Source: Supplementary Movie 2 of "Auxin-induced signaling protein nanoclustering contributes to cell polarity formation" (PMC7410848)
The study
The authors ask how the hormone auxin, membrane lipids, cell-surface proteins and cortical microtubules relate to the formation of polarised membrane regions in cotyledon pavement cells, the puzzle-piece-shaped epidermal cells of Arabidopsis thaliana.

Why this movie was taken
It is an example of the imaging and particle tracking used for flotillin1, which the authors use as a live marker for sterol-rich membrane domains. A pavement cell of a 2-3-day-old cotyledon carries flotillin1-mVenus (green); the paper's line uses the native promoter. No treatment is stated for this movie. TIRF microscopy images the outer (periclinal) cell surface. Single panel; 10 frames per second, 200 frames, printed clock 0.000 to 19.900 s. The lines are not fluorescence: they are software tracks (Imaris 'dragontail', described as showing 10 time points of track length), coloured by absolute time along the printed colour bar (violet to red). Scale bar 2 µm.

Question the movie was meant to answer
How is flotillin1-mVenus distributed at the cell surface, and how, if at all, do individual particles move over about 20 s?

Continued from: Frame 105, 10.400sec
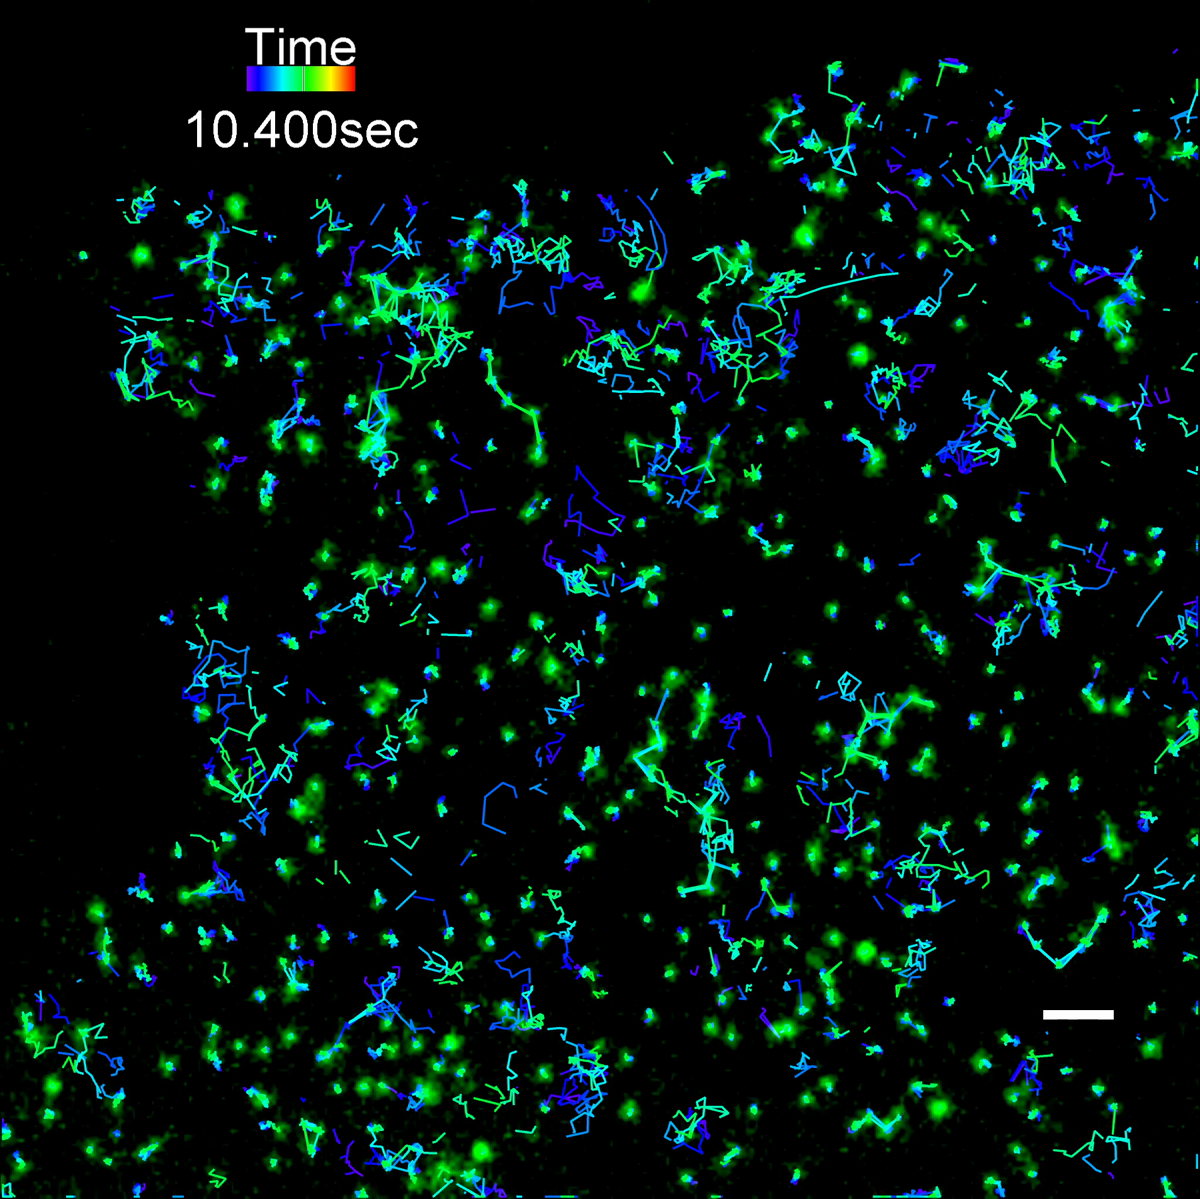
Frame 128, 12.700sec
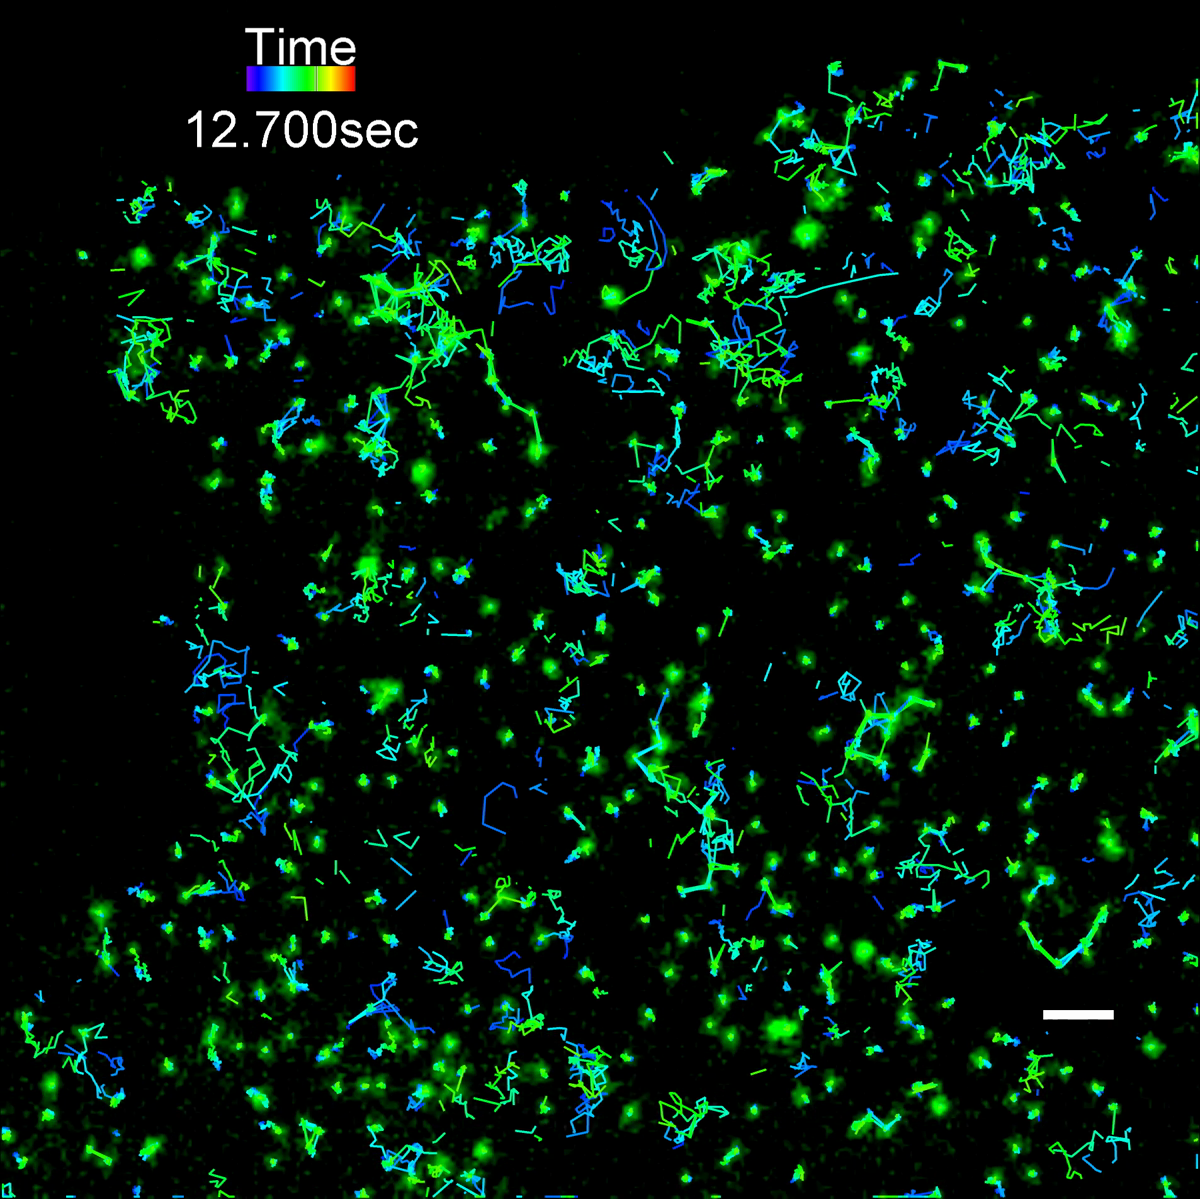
Flotillin1 clusters can move and then settle again, while most of their neighbours stay anchored. The bright cluster near the upper margin continues for a further 0.7 µm or so, turning sideways, and stops at about 10.9 s; it then stays within its usual jitter until 12.7 s. From its release at 9.4 s it has travelled roughly 2 µm in about 1.5 s at fairly constant brightness, so it moved along the membrane or just beneath it rather than rising and sinking. That is well beyond the 0.7 µm or so expected from the faster Flot1 population reported elsewhere (PMC7084554). A subsurface vesicle that pauses, or a domain recaptured by the wall or cortex, could produce such a stop.

Below the elongated upper-left patch, another cluster shows the opposite behaviour: it holds its place while its signal roughly doubles between 11.8 and 12.6 s. At 12.2 s a diffuse bridge links it briefly to the patch, so material arriving from there or from deeper cytoplasm is possible, as is local recruitment of flotillin1.

By 11.6 s the trace along the diagonal chain has been joined to the nearby patch although the chain's clusters remain, which strengthens the mislinking explanation. The earliest trails have now disappeared, so lines persist for roughly 10 s; their loss does not mean motion has stopped.

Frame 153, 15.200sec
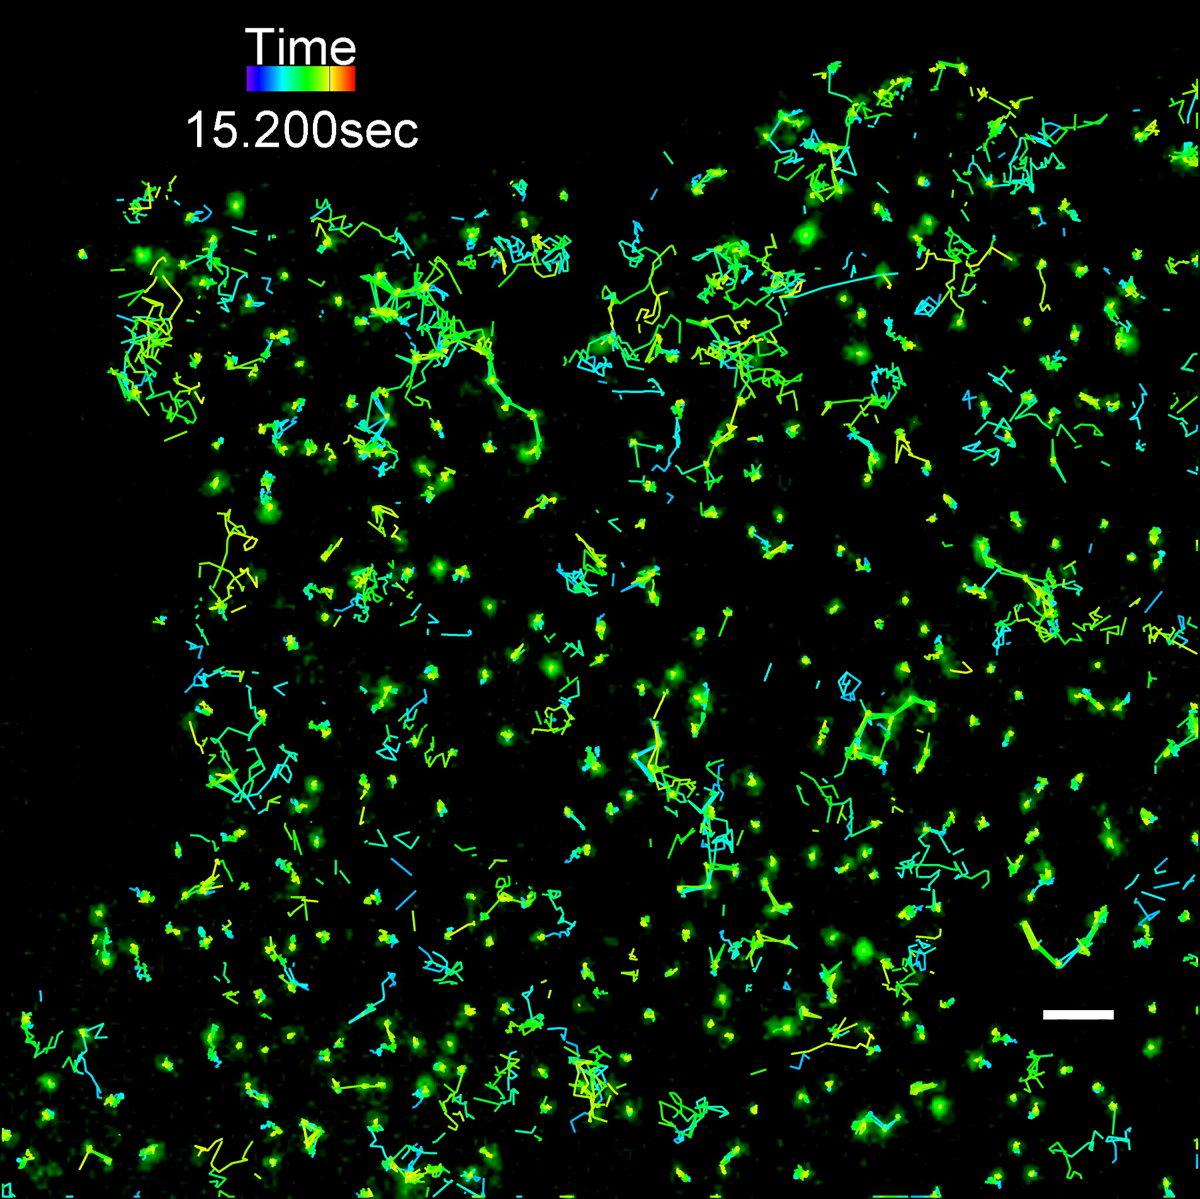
The anchored flotillin1 majority persists, but anchoring of an individual cluster can be temporary. The bright cluster near the upper margin holds position for about 3.4 s after its stop, until 14.3 s. Its signal then stretches inward and shifts by about 0.9 µm within roughly 0.4 s, pauses again, and starts moving once more at 15.2 s. The intermediate, stretched positions make one moving object more likely than replacement by a new spot. Pauses joined by quick steps suit a vesicle that is repeatedly tethered under the membrane, or a domain caught by successive barriers in wall or cortex.

Near the left margin two dim spots are active at once. One moves toward the upper margin from about 12.7 to 13.1 s, hovers, then shifts back before fading by 15.2 s; a second appears behind it at 13.3 s, and at 13.4 s the two lie nearly 2 µm apart. Both fit mobile subsurface vesicles better than anchored domains.

The cluster below the elongated upper-left patch divides its signal at about 13.3 s, when a second spot appears about 0.7 µm away and then weakens. A piece leaving the cluster or a separate arrival are both possible. A left-of-centre cluster fades in place between 14.4 and 15.2 s, while the diagonal chain persists.

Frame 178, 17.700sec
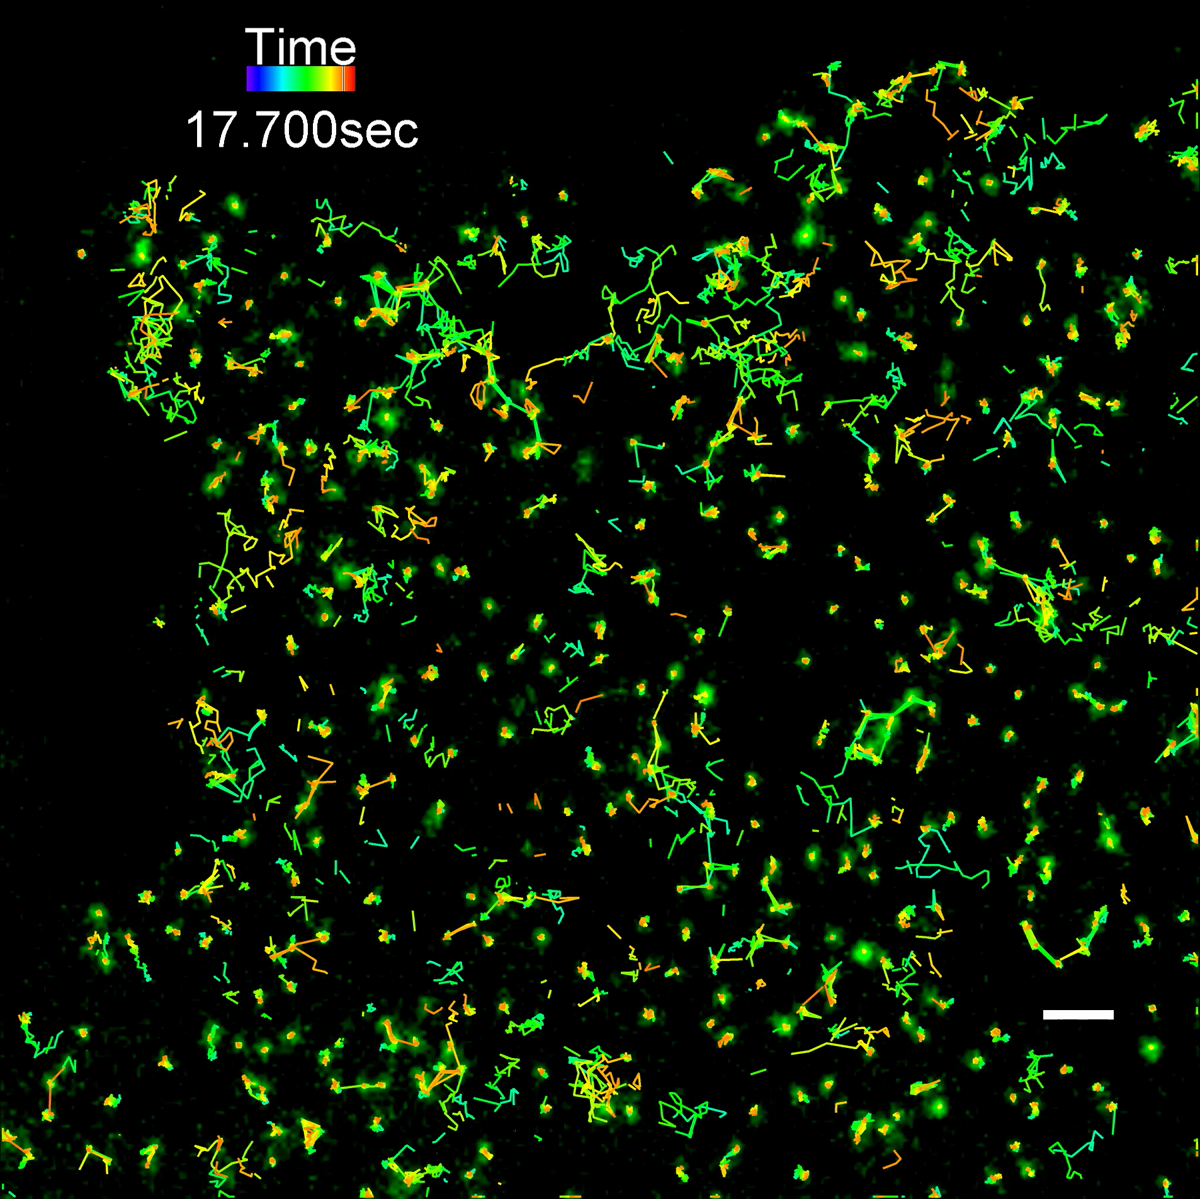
Flotillin1 stays anchored in most domains, while one object now makes its longest run through the sparse membrane between them. The bright cluster that came from the upper margin in steps leaves the crowded patch where it had paused at 15.1 s and crosses an empty gap toward the diagonal chain, covering about 2.4 µm by 15.9 s, roughly 3 µm/s. A spot is visible at the head of its track throughout the crossing, so this is the same object and not an unconnected flash. It then dims sharply at 16.0 s, and weaker signal can be followed to the chain by about 16.4 s. A pause–run–pause path suits a vesicle carried just under the membrane and halted at intervals; the dimming could mean that it sinks, or that its flotillin1 disperses. The chain keeps its place and brightens nearby afterwards, so some of this material may have stopped there.

Left of centre, one bright cluster loses more than half its signal between 17.2 and 17.6 s with no obvious bright spot moving away. A diffuse patch near the left side brightens at about 16.0 s and then weakens, and another blurred spot appears in an empty area by 17.3 s. Such blur suits objects slightly deeper in the illuminated layer, or loosely dispersed flotillin1.

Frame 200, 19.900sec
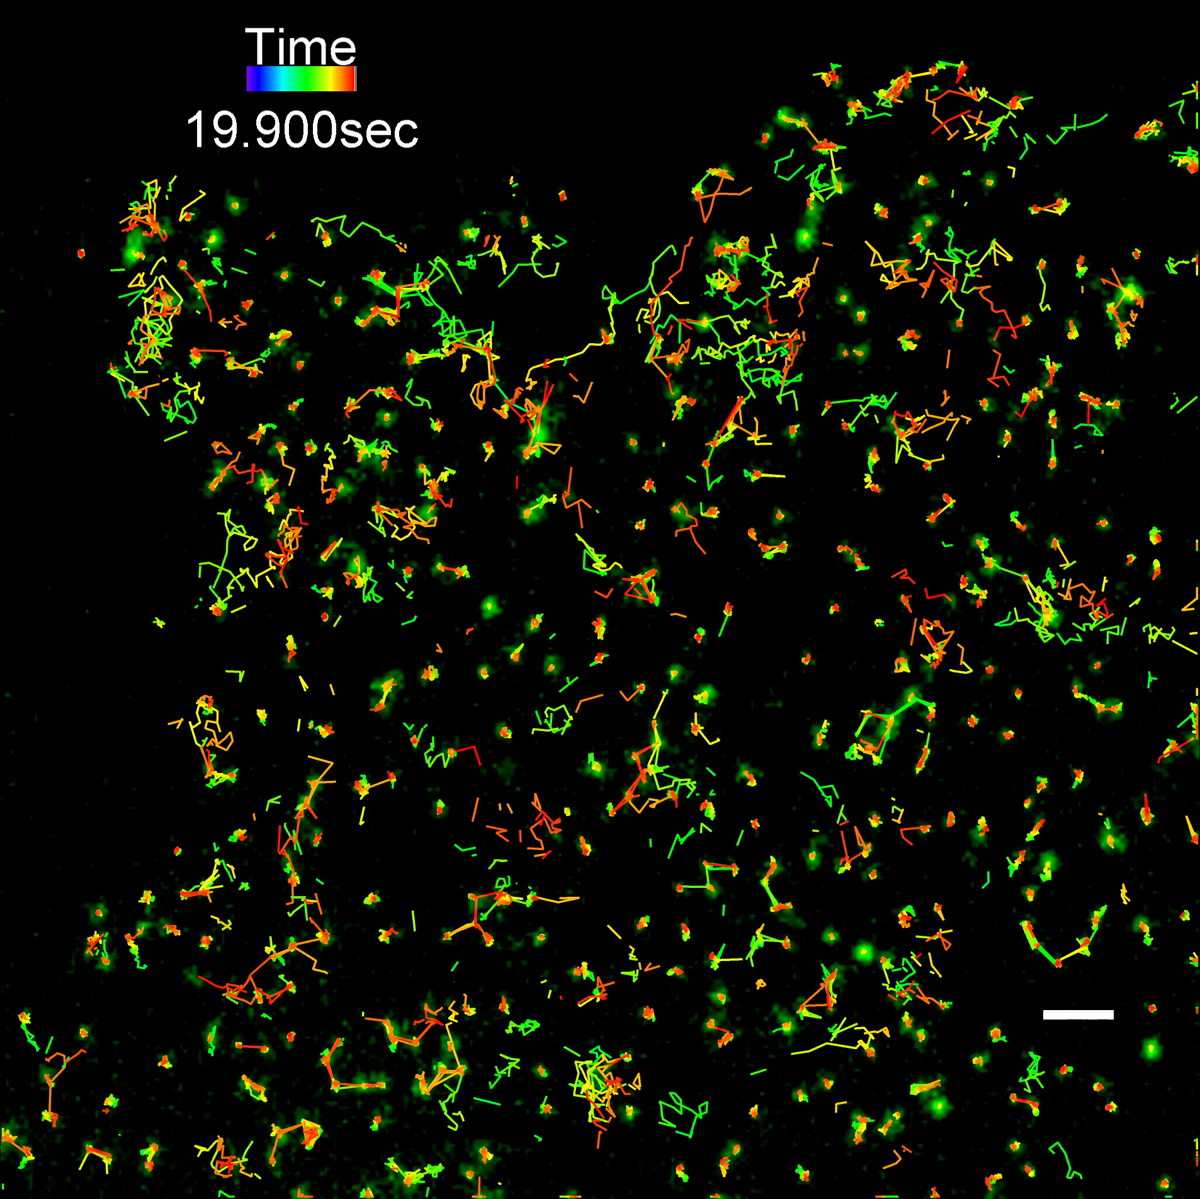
Flotillin1 ends the movie as it began: most domains are anchored, but how much signal each holds still changes within a second. The diagonal chain flares near its middle from about 18.6 to 19.1 s. The diffuse bright signal then moves about 1.2 µm toward the chain's lower end by 19.7 s, passing through intermediate positions while the chain's lower cluster stays put. A vesicle passing beneath is now the better explanation, though unresolved domains brightening in turn could look similar; the chain's fixed outline does not mean fixed content.

Left of centre, the site that had dimmed by 17.6 s is bright again around 19.0–19.3 s. Its signal then drops as a blurred spot swells about 0.6 µm away at 19.5 s, so a short displacement or local exchange are both possible. The whole field also dims after 19.5 s, so fading in the last few frames says little about single clusters.

Over 20 s about three in five of the brightest starting clusters still have a cluster within 0.35 µm of their first position, despite heavy dimming, against about one in ten by chance. The cell shows no shared flow, only confined domains and a mobile minority. What confines them, and whether losses are endocytosis, would need cytoskeletal, wall or endocytic markers and perturbations.

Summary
Flotillin1 sits at the outer membrane of this cotyledon pavement cell in about 400 separate clusters, typically half a micrometre wide. In other work, flotillins self-assemble on the membrane's inner face and associate with sterol-rich domains, while wall and cortical cytoskeleton restrict diffusion of membrane proteins. At 0 s the clusters are unevenly spaced, some in rows and patches. Most are anchored: about four in five still have a cluster at their starting position after 1.3 s, and three in five of the brightest do after 19.9 s, far above chance. Their signal is less stable, and some clusters brighten, fade or divide within about a second, as at 12.6, 13.3 and 17.6 s. Gradual dimming probably includes bleaching, and the whole field flickers between frames, so only changes that stand out from neighbours count.

A minority truly moves, with visible spots at the track heads. One spot runs out and back near the upper margin at 3.2–4.7 s, and another crosses 3.4 µm at about 7 µm/s (6.9–7.4 s). A bright cluster leaves its place at 9.4 s, pauses from 10.9 to 14.3 s, steps inward, then crosses a gap at about 3 µm/s (15.1–15.9 s). These are probably vesicles just beneath the membrane. No shared flow appears.

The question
Largely answered for this cell. Flotillin1-mVenus is distributed as discrete clusters (0 s), and most persistent ones stay put. A minority moves in three ways: confined zigzags or loops, pause-and-run paths, and rare fast straight runs, without a common direction. Tracks must still be checked against signal, because the software sometimes joins fixed neighbours, as along the diagonal chain at 9.9 s. The lines persist for about 10 s, so their density is not a measure of speed. Published Flot1 tracking also finds a slow and a faster population (PMC7084554, PMC9127874), but the fastest runs here exceed what that diffusion allows. This single untreated cell cannot show what anchors the domains, whether disappearance is endocytosis, or whether auxin, sterols or microtubules matter.

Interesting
1. Activity recurs at certain sites. Tracks refill a region about 2–3 µm wide near the lower middle at 3.2, 10.4, 15.2 and 19.9 s. It could be a trapped vesicle or a site of repeated flotillin1 exchange. Recurrence is fairly sure, the cause is not. Imaging with endosome and membrane markers, with TIRF and deeper views alternating, would test this.

2. Position outlasts brightness: the diagonal chain persists while its signal fluctuates, and a diffuse signal moves along it at 19.1–19.7 s. A scaffold may hold sites whose flotillin1 content turns over, though vesicles passing beneath could mimic this. I am moderately sure. Photobleaching single clusters, with microtubules labelled and then depolymerised, would test it.

3. Flotillin1 seems to mark two kinds of object: anchored domains and carriers. The 7 µm/s run exceeds the roughly 4 µm/s given for streaming in Arabidopsis (PMC4591342), and the pause-and-run object stops for seconds before moving again. The movements are clear; that they are actin-based vesicles is a guess. Imaging flotillin1 with actin and endosome markers, then depolymerising actin, should abolish the runs but spare the anchored domains.

